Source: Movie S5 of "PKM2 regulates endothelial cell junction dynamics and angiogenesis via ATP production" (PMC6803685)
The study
The authors silence PKM2, or inhibit it with the drug shikonin, in human umbilical vein endothelial cells (HUVECs) and in mouse retina, and examine cell-cell junctions, migration and vessel sprouting.

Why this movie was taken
It is the vehicle-treated, unstimulated control in a set of four (vehicle or shikonin, each without or with the growth factor VEGF). The HUVECs carry a lentivirus coding for VE-cadherin-GFP (green), which reports the endothelial adhesion protein VE-cadherin, found at cell-cell junctions. Single panel, live confocal imaging at 37 °C and 5% CO2, one frame per minute, 15 frames. The printed clock is hh:mm (although it also says 'min') and runs from 00:00 to 00:14, so 14 min. Scale bar 10 µm. The treatment is not printed in the frames; it comes from the caption and file order.

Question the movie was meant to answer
How does VE-cadherin at the junctions between neighbouring cells behave over about 15 min without inhibitor or VEGF, as a baseline for the other conditions?

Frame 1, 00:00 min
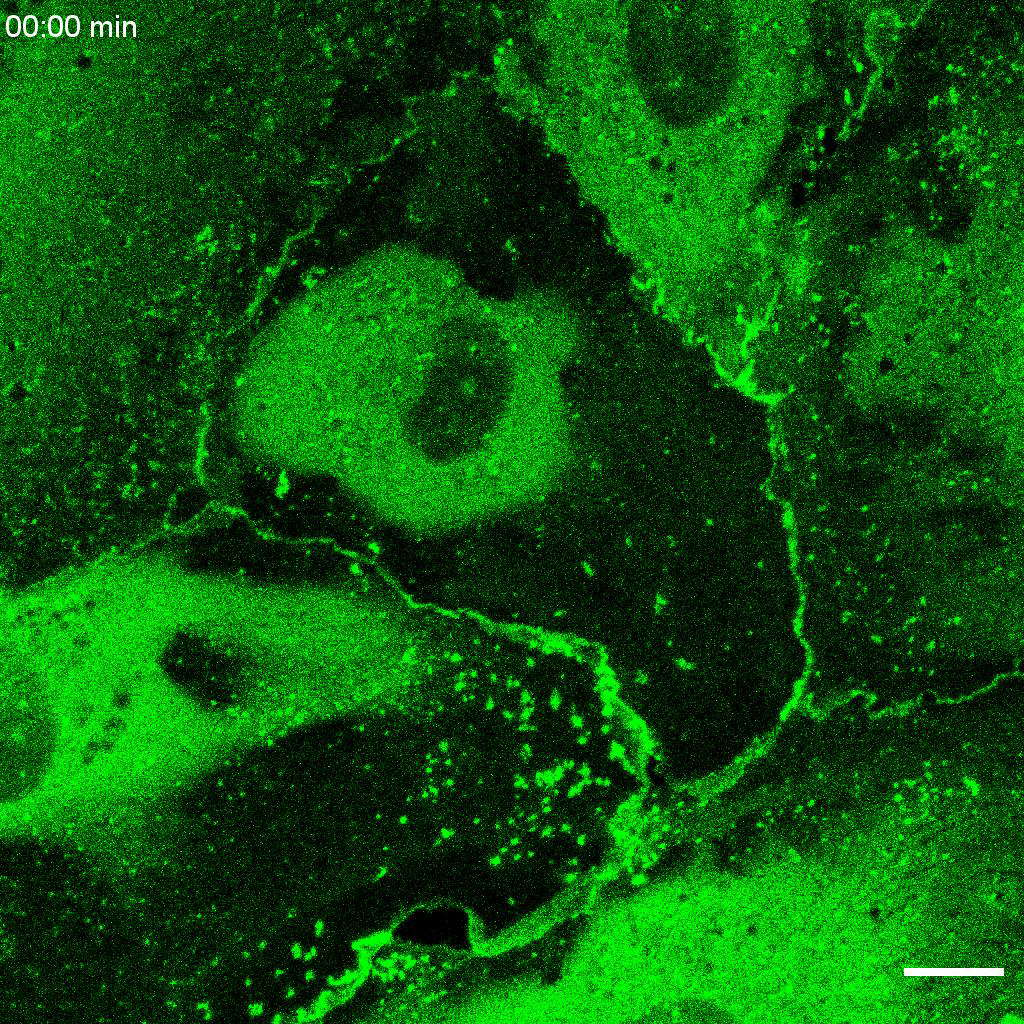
These HUVECs form a monolayer in which VE-cadherin holds neighbours together: its extracellular domains bind between cells, while its tail connects through catenins to actin. In endothelium generally, junctions stay closed while being rebuilt, as VE-cadherin is delivered, clustered, pulled by actomyosin, internalised, and recycled or degraded. This untreated baseline asks how much of that remodelling occurs within 14 min without VEGF, which is known to loosen junctions, or shikonin.

At the start the monolayer is largely joined but its junctions are not uniform. VE-cadherin-GFP outlines much of the central cell, as a thin, nearly continuous line against some neighbours, a broader, meshlike band at the lower right, where membranes probably overlap, and a serrated, patchy edge against the upper neighbour, which suggests uneven tension or protrusive contact. The lower border carries a thick VE-cadherin cord ending at an opening about 8 µm wide, probably a gap between cells, and two pores of about 2 µm already interrupt the junction between the upper and right neighbours. Puncta crowd beside the broad junction in the cell below; they may be endocytic or recycling vesicles, though surface clusters are possible in one still. The diffuse signal around, but largely excluded from, nuclei probably includes newly made protein in the ER and varies with expression between cells, so its brightness does not measure adhesion.

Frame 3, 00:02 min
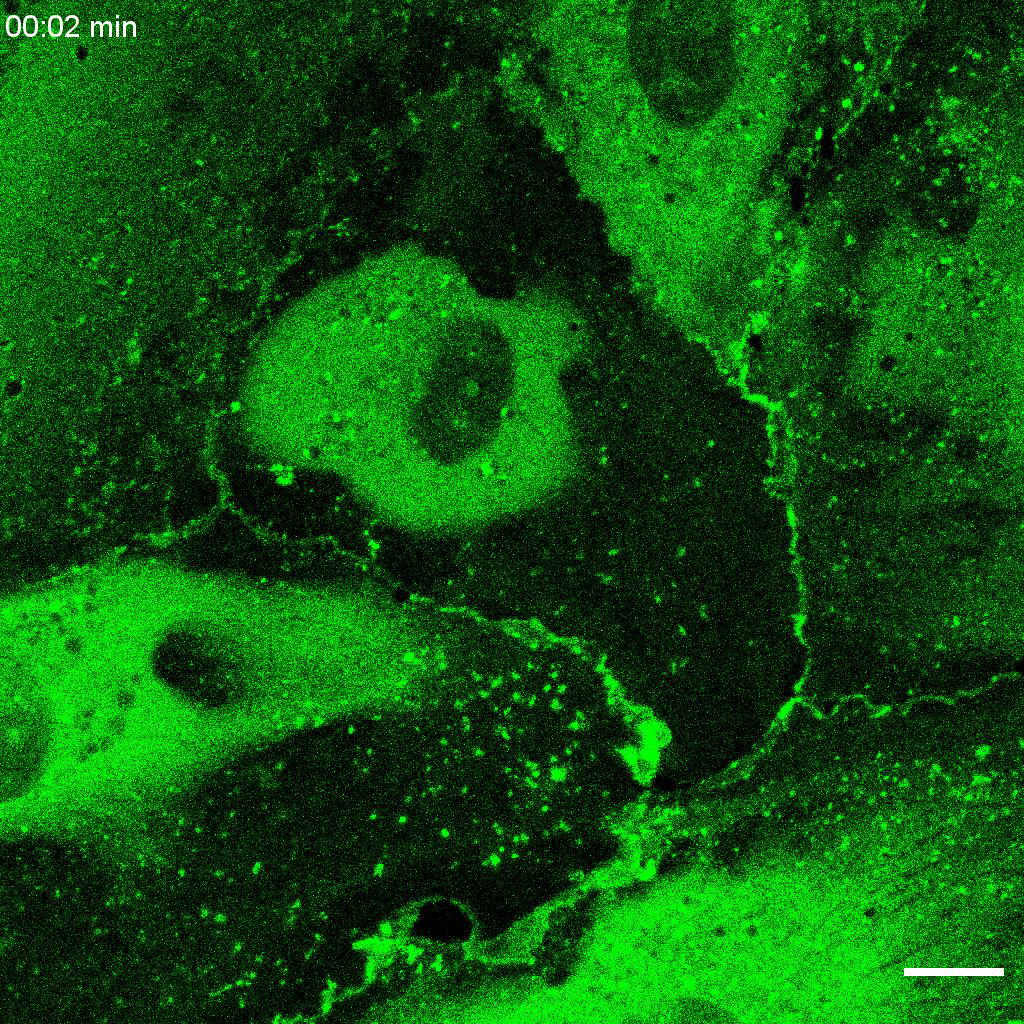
Within two minutes the cells redistribute VE-cadherin along contacts that mostly stay in place, so resting junctions are already being remodelled without VEGF. Where the central cell meets its lower-left neighbour, the broad band has gathered by 1 min into a dense plaque that is more compact at 2 min, with only sparse signal linking it to the meshwork below. Total VE-cadherin in that contact hardly rises as it gathers, which with the speed favours rearrangement of existing protein over synthesis. Actomyosin pulling laterally on cadherin clusters, or folding of overlapping membranes, could do this.

Adhesion also opens locally. At the plaque's base a pore just under 2 µm appears at the three-cell corner by 2 min, and a smaller one opens near where the upper, right and central cells meet. The gap on the lower border narrows and rounds up while VE-cadherin still frames it, without sealing, and the thick cord on one side of it loses over a third of its signal.

The puncta thin out and change arrangement every minute, which suits mobile vesicles, but at this sampling they cannot be tracked. The central cell's left and upper borders become faint and patchy at 2 min; a slight focus shift could explain that, so I would not yet call it VE-cadherin loss.

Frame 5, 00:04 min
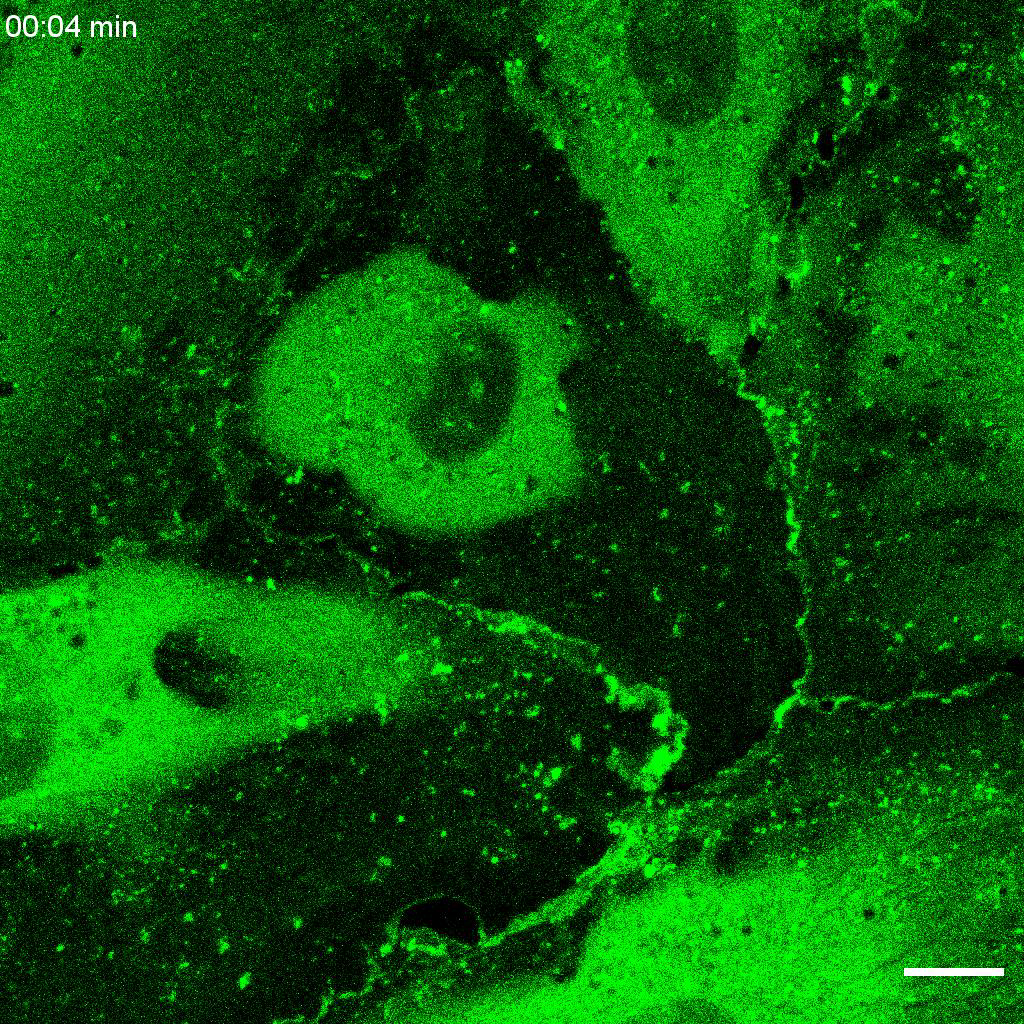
The cells unfold the dense VE-cadherin plaque almost as fast as they gathered it, so it was a passing arrangement rather than a lasting reinforcement. By 3 min it has opened into a hook, and by 4 min into a thinner, clumpy arc whose outer edge has bulged roughly 2 µm toward the central cell, with little change in its total VE-cadherin. The lower-left neighbour may be pushing a small lobe against or across the central cell. In HUVECs, Arp2/3-driven lamellipodia at junctions are known to make such overlaps and seed new VE-cadherin contacts (PMC7815704). Without an actin marker, though, pulling by the central cell or simple membrane unfolding fits equally well.

The lower border, by contrast, loses VE-cadherin. The gap widens again, from about 6 to 8 µm, so its earlier narrowing was not the start of sealing; the thick cord on one side drops by about two-thirds to a thin line, and the broad sheet on the other shrinks by 3 min to a narrow band, consistent with lost overlap or local tension. The hole near the meeting of the upper, right and central cells enlarges to nearly 2 µm. The central cell's left border fades further while its cytoplasm there starts to draw inward, by about 1.5 µm, probably local contraction. Its right-hand junction stays in place though patchier.

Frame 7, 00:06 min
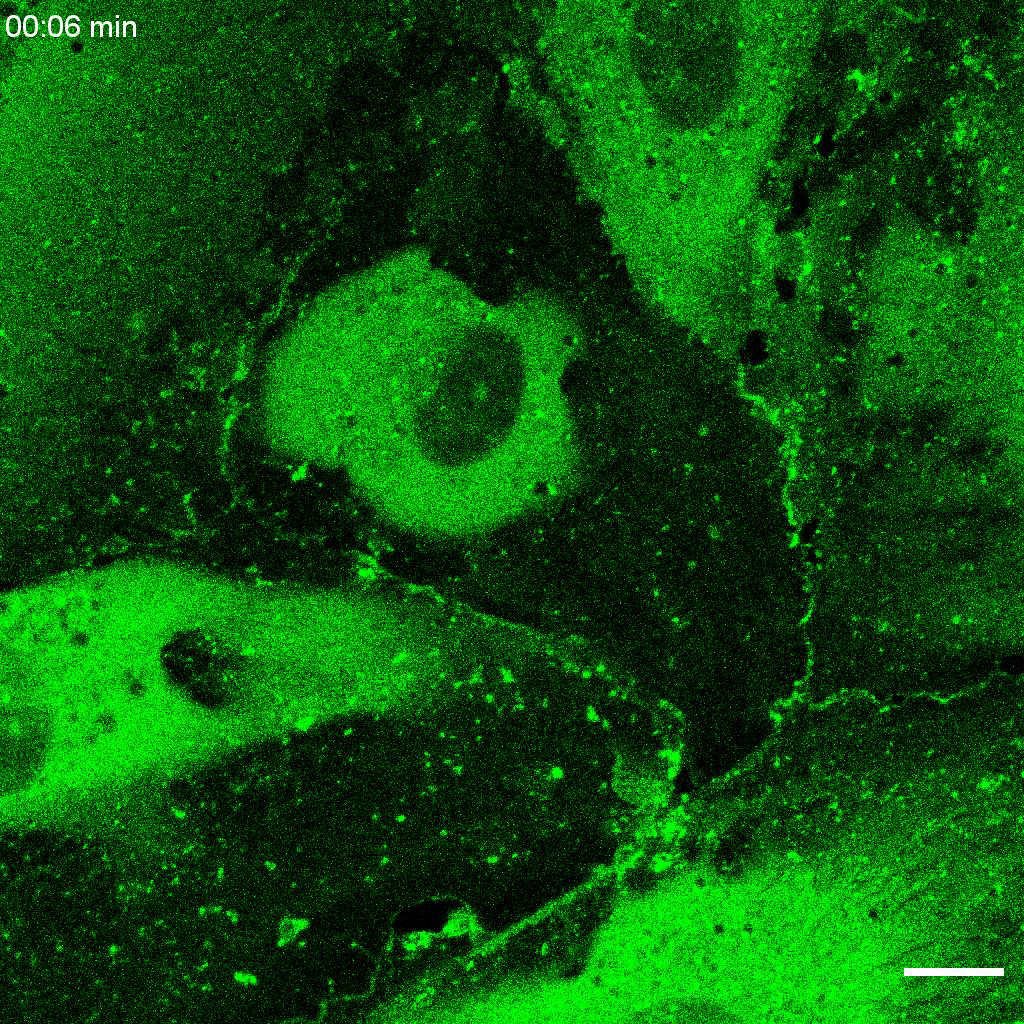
The lower-left neighbour and central cell dismantle the remaining plaque. At 5 min VE-cadherin still clumps at its base; by 6 min the arc is faint and patchy, backed by a diffuse patch about 5 µm wide. A VE-cadherin-bearing membrane overlap would look like this, which modestly favours the lobe idea over simple unfolding. Spreading is not the whole story, because total signal in arc and patch together falls by about a quarter over these two minutes, so some VE-cadherin has left this plane, by internalisation, dispersal or movement out of focus.

At the lower gap, VE-cadherin-rich membrane appears inside the opening at 5 min and forms a dense lobe at its right end by 6 min, cutting the clear space back to about 6 µm. The cells are probably covering the hole from one side, but this gap has reopened before.

Elsewhere adhesion loosens locally: the hole where the upper and right neighbours meet the central cell enlarges to roughly 3 µm, a new one of about 1.5 µm opens higher on the upper–right junction, and another opens lower on the central cell's right border. The central cell's left border is again a visible line, so its fading at 2 min was not lasting VE-cadherin loss.

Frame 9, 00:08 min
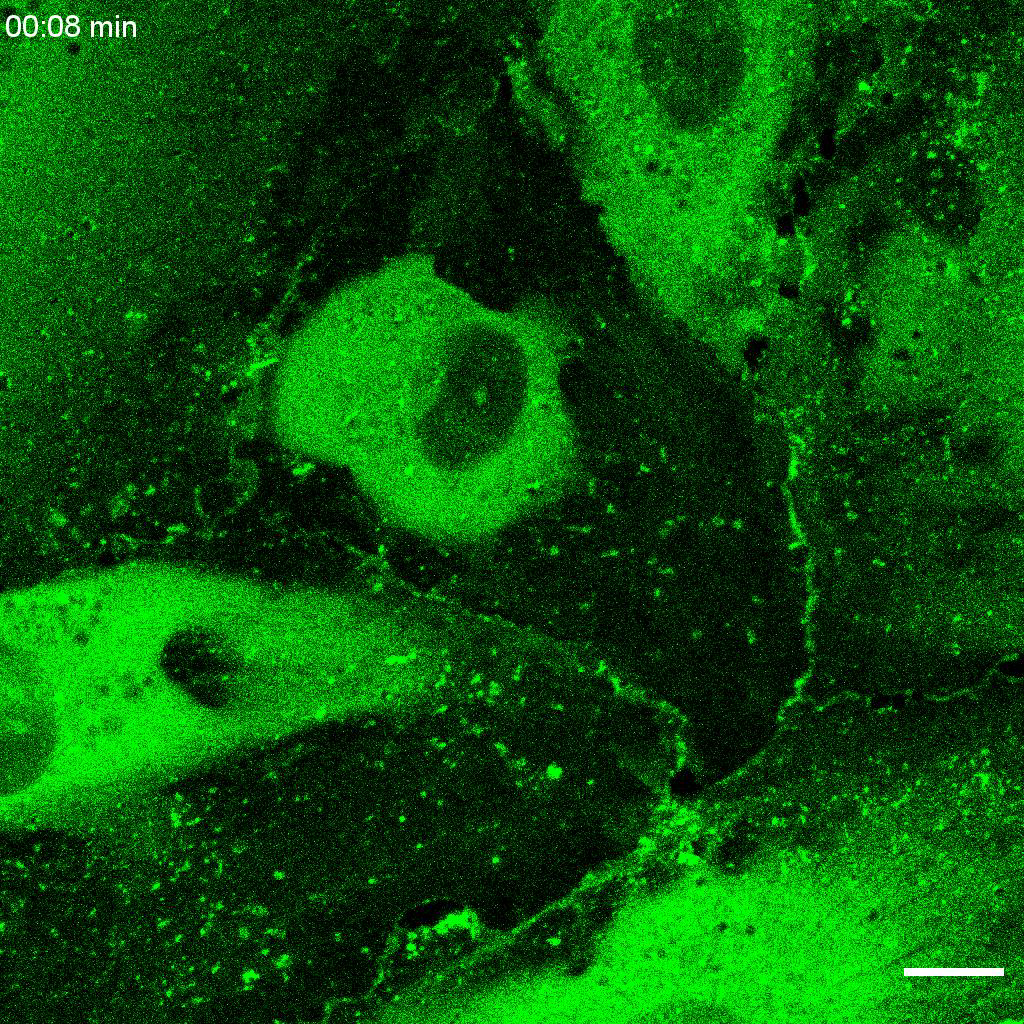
The cells cover the lower gap within a minute, then partly uncover it, so closure here is a reversible contest. At 7 min a VE-cadherin-bearing sheet fills nearly the whole opening; by 8 min a slit about 4 µm long reappears along its upper edge, with dense clusters heaped below. A lamella probably spread across and then retracted or was pulled back, clustering its VE-cadherin as retracting junctional lamellipodia are known to do (PMC7815704), though membrane moving through the focal plane could contribute.

The diffuse patch behind the former plaque largely fades by 7 min, leaving a thin border and a faint wedge, which suits a short-lived overlap. Its VE-cadherin does not return to the border: the signal of the whole contact falls by more than half in two minutes, so the protein has dispersed, been internalised or left the focal plane. At that corner the three-cell pore becomes clearer, just over 2 µm across.

The central cell's right border repairs its lower hole and regains a nearly continuous line, while its upper stretch becomes faint. Small openings appear along the junction between the right and lower-right neighbours, and the left border breaks into short curved segments. Without VEGF, then, adhesion is gained and lost side by side, though the former plaque contact shows a clear net loss.

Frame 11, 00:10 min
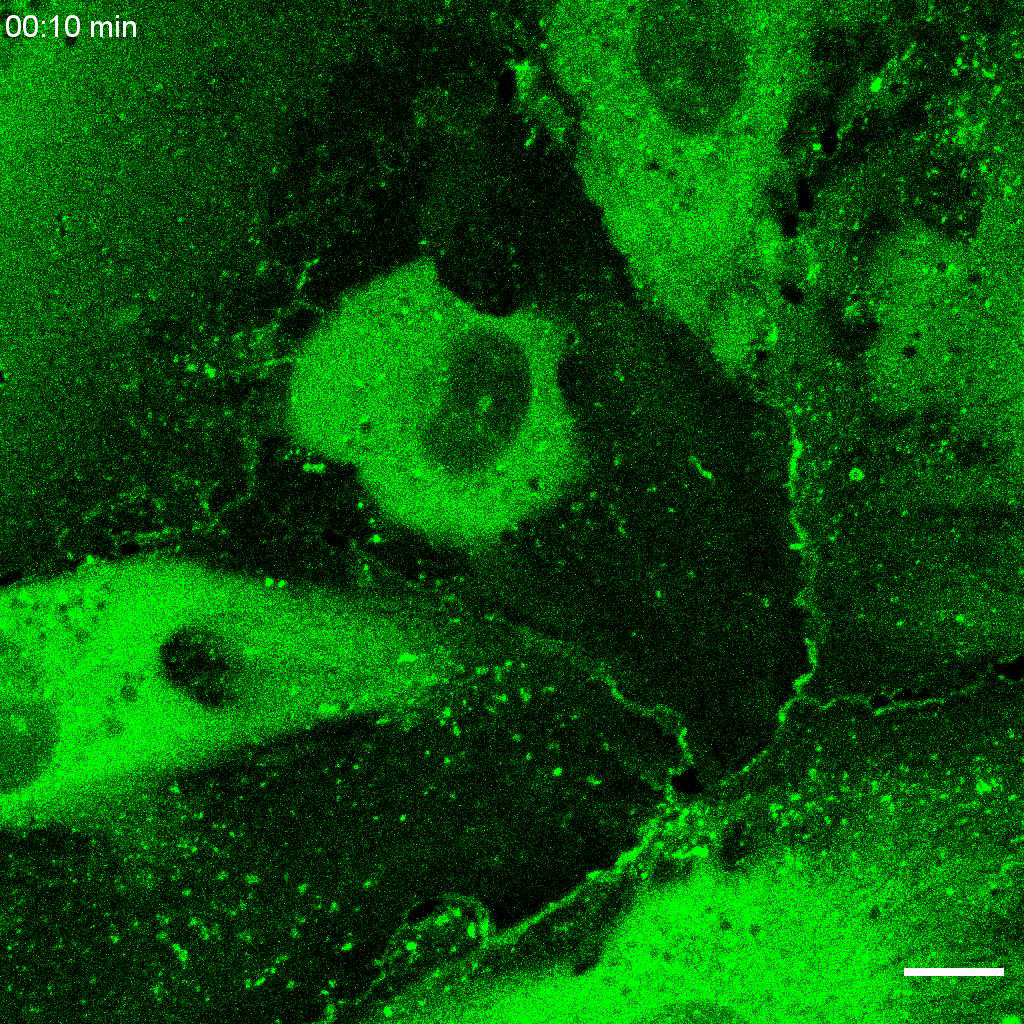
The cells cover the lower gap again. Its slit is nearly gone by 9 min, and at 10 min a VE-cadherin-rimmed loop encloses a faintly labelled sheet, leaving only a small dark remnant. The dense clusters thin into scattered puncta, as expected if a retracted lamella re-spread and diluted its VE-cadherin, though internalisation or focus could contribute.

Where the upper and right neighbours meet the central cell, the hole shrinks from about 3 to 1 µm. A diffuse VE-cadherin patch appears beside it, and the faint upper stretch of the right border becomes a line again. New membrane overlap probably helps close it. The three-cell pore persists at the lower corner. Gaps in HUVEC monolayers are known to open preferentially where three cells meet (PMC6497229), so this corner may be mechanically weak.

The central cell's left side is less settled. Its hooked contact flattens and fades, a thick streak breaks into puncta, and its perinuclear cytoplasm draws inward by roughly 1.5 µm, suggesting local contraction. The lower border's left half also fades, and a dark opening about 2 µm long forms there by 10 min, so the cells are probably separating and not merely drifting out of focus. Resting junctions are still exchanging closures for local weakening.

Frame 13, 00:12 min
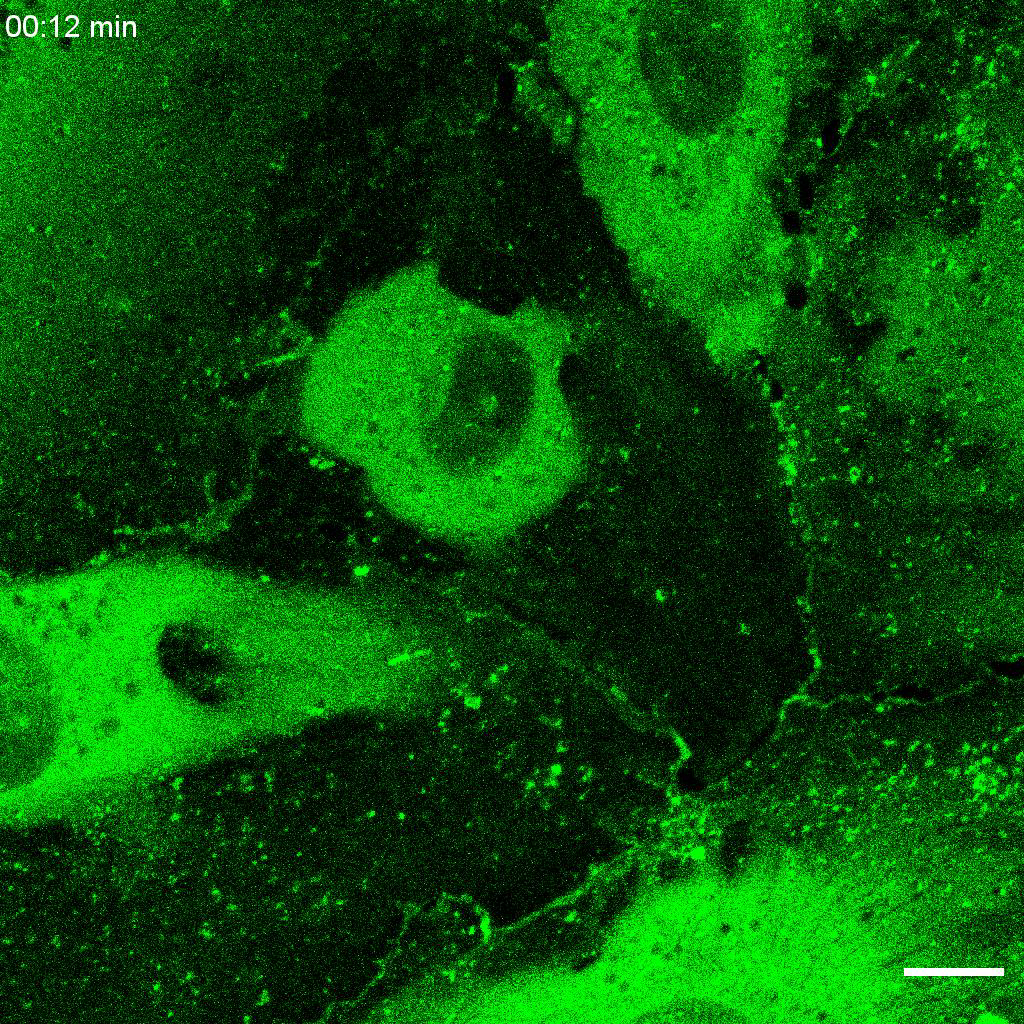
The central cell's right border loses its seal again: VE-cadherin is a nearly continuous line at 10 min, beaded at 11 and, over much of its length, separate puncta at 12. A hole of about 1 µm appears near its top, so the repair seen earlier did not hold. Clusters pulled apart by tension or internalised locally would both look like this, while a focus shift could exaggerate the fading.

Other small openings widen. The hole higher on the upper–right junction grows to nearly 2 µm, those between the right and lower-right neighbours lengthen into a slit of about 3 µm, and the one on the central cell's lower-left border reaches about 2.5 µm. The three-cell pore persists. At the lower gap, the looped VE-cadherin opens into an arched border, and its inner clusters disperse without a wide gap returning.

The broad junction at the lower right swells into a dense wedge at 11 min and thins to a mesh by 12, probably a brief membrane overlap. The central cell's left cytoplasm draws in another 1 µm while its outer contacts regain a streak and a broader patch, so adhesion there survives the retraction. In the lower-left neighbour, one VE-cadherin rod lengthens from about 2 to 4 µm, possibly a tubular endosome, though aligned vesicles fit too.

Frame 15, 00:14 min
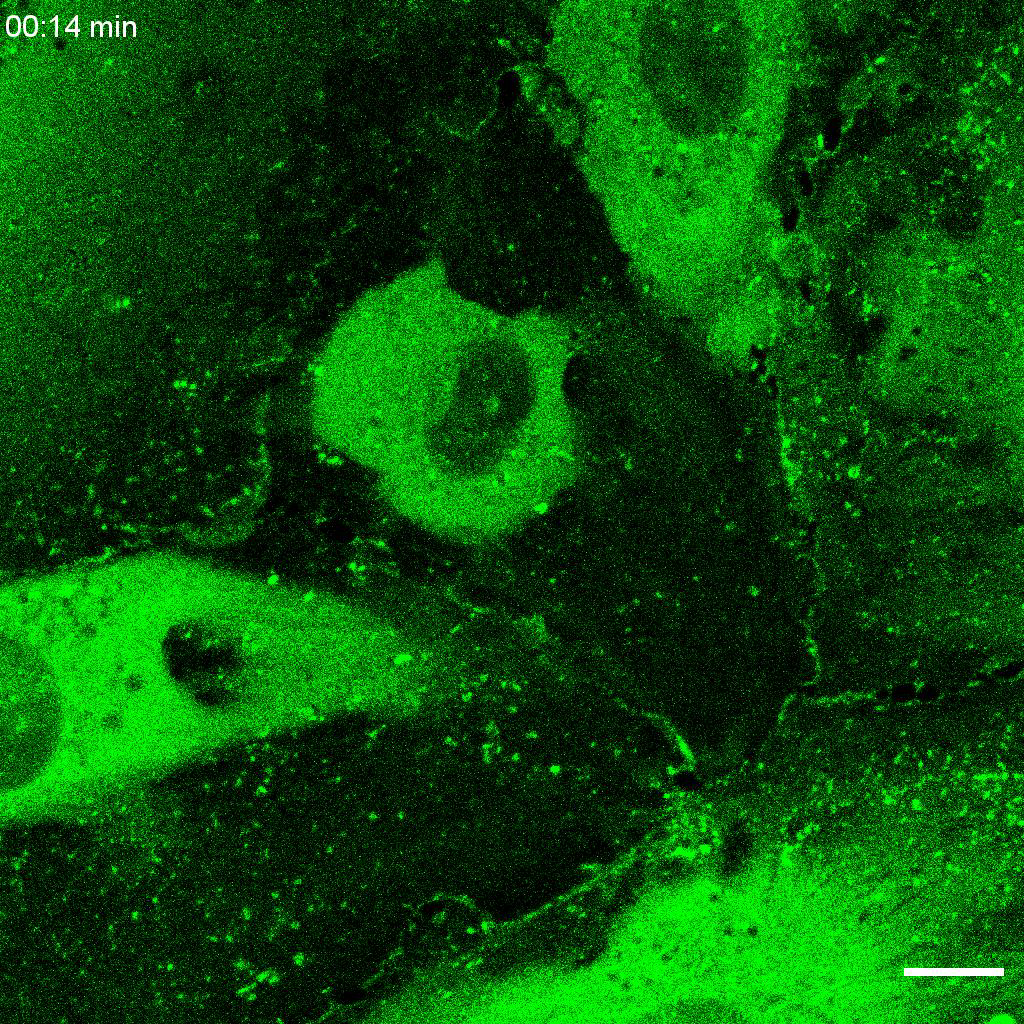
The monolayer stays joined, still swapping openings for new contacts, but its VE-cadherin borders are now thinner and more interrupted than at the start. Between the upper and right neighbours, a roughly 2 µm hole persists through 13 min and nearly disappears by 14, while a VE-cadherin-rimmed loop forms just above it, probably a small membrane overlap covering it. The central cell's right border does not recover: short beaded stretches and a faint wavy line alternate with breaks, and dark holes remain at its top. Between the right and lower-right neighbours, VE-cadherin briefly strengthens at 13 min although openings remain, and a new one of about 2 µm appears along the lower cells' junction. The three-cell pore persists.

The central cell's left cytoplasm draws in about 1 µm more, yet its outer contact forms a longer curved border, so adhesion there survives retraction. The diagonal border below it stays broken, and the opening on it widens to nearly 3 µm, so cells are probably parting there. The VE-cadherin rod shortens to under 2 µm by 13 min, which fits a retracting tubule or dispersing vesicles. Baseline junctions are thus restless: wide gaps have closed and small ones opened, while junctional VE-cadherin has fallen even though the diffuse intracellular signal has not.

